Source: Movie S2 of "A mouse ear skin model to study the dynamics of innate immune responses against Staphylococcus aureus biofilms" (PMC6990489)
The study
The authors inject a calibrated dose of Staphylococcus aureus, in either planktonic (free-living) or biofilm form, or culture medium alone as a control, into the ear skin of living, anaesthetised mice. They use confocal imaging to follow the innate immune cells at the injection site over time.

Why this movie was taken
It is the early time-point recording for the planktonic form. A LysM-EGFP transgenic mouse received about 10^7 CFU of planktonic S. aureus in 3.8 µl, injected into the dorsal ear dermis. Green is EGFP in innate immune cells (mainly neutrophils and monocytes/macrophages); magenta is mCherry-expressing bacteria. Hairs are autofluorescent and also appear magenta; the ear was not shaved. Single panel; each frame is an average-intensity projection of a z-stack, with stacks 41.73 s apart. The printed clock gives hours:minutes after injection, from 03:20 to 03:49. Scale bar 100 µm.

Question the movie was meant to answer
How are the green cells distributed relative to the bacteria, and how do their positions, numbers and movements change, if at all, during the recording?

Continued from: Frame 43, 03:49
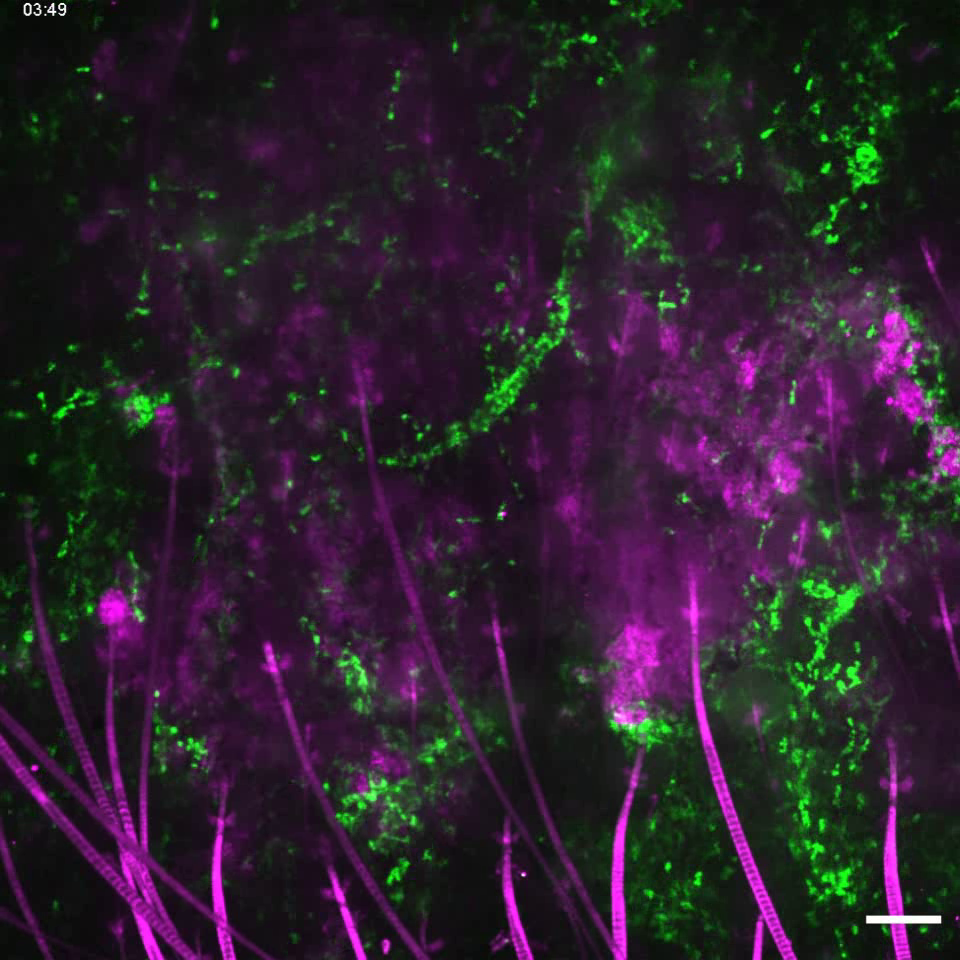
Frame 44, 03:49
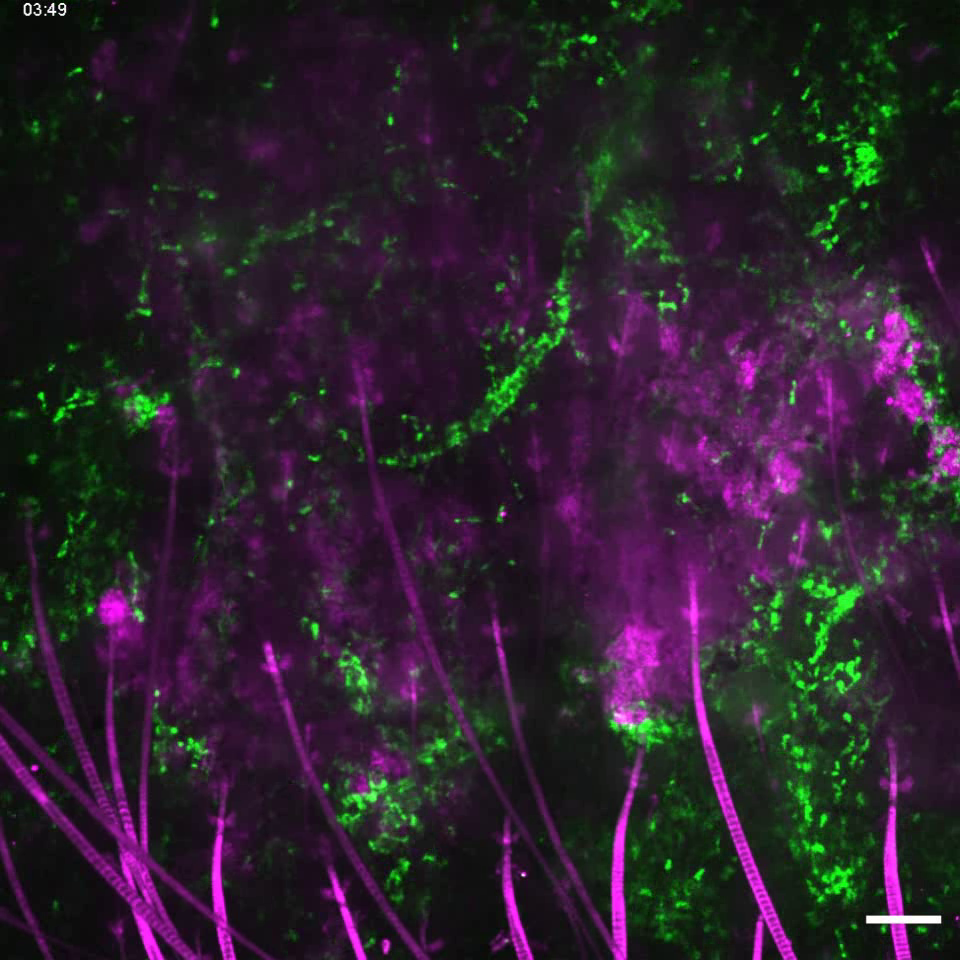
The phagocytes keep crawling through this last interval, which is a single stack of about 42 seconds, so only small steps are resolved. Below the branched clump, the strand that had just re-formed straightens and now runs into the clump's arm, while a cell at its side separates and small gaps open at its lower end. The neighbouring cells bend and reposition by roughly a cell length or less, and the outer file stays patchy. Cells thus join and leave the same strand within a minute, as expected if each crawls independently with brief contacts, though a shared tissue path could keep them aligned.

In the distant group, the knot changes outline but neither disperses nor clearly grows. The cluster under the dense patch, the vessel-like track and the bacterial deposits hold. The recording therefore ends with continued local exchange around the bacteria and no visible invasion or clearance; killing inside phagocytes cannot be judged from these projections.

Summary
In infected dermis, sentinel cells sense bacteria and activate nearby venules, and LysM-EGFP phagocytes then leave the blood and crawl through the tissue. At 03:20 phagocytes already filled a long vessel-like track and gathered at bacterial margins, while dense mCherry patches held few bright cells. An ear given only medium also holds scattered EGFP cells, but no such packed tracks or clumps.

From 03:24 phagocytes changed shape and neighbours, and from 03:28 a few moved into the haze, mostly turning along its margin. Below the branched clump, cells formed loose files (03:36), drew into a strand (03:40), separated (03:45) and linked again by 03:49. Such reversible contacts fit individually crawling neutrophils guided by local cues or shared tissue paths. Other groups were steadier: the distant chain stayed linked once formed, and a cluster at one hair base kept growing.

The filled track kept much of its cell pattern throughout, suggesting adherent or perivascular cells rather than flowing blood. The cluster under the dense patch stayed in place but broadened by about a third. The large bacterial deposits kept their shape. Their mCherry faded by about 20%, as did autofluorescent hairs, so bleaching rather than clearance is the likely cause.

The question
The movie answers much of it. Distribution is clear: phagocytes lie along vessel-like tracks, scattered between deposits and against bacterial edges, with overlap at some margins but sparse occupation of dense cores (03:20, 03:49). Movement is also clear: most isolated cells shift little, but those that travel crawl at a median of about 6 µm per minute, near the 8 reported for LysM-EGFP neutrophils in infected footpad (PMC2645696). Their headings vary widely but lean toward the bacteria on average, while crowded groups assemble and disperse without a common front (03:36, 03:45, 03:49). EGFP-bright area rises by roughly 40% around and below the branched clump and by about a tenth over the field, while the medium-only recording stays flat. Continuing arrival is therefore likely, but averaging depth leaves cells rising from below possible and prevents proof of uptake. In other work with this ear model, phagocytes move faster and straighter at planktonic than at biofilm sites (PMC8435793).

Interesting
1. Phagocytes near one hair base change from an extended strand (03:20) to a compact cluster that grows by more than a third (03:49) while the strand shrinks. This could be a small neutrophil swarm around bacteria or damaged tissue. I am confident of the rearrangement, but not of the cause. Single-cell 3D tracking with LTB4-receptor blockade would test it.

2. The phagocyte cluster under the dense patch sits where a hair shaft begins, and broadens there. The follicle may supply chemokines or a path for bacteria, but part of the patch may be follicle autofluorescence. My confidence is moderate for the position and low for its meaning. Spectral imaging, uninfected ears and follicle and chemokine staining would help.

3. The isolated travelling cells lean toward the bacteria although no front forms. Weak chemotaxis, diluted by competing signals from other leukocytes, could explain this, but tissue paths converging on the injection site could too. My confidence is moderate for the lean and low for its cause. Tracking in 3D, repeated in several ears and with chemoattractant receptors blocked, would separate these.

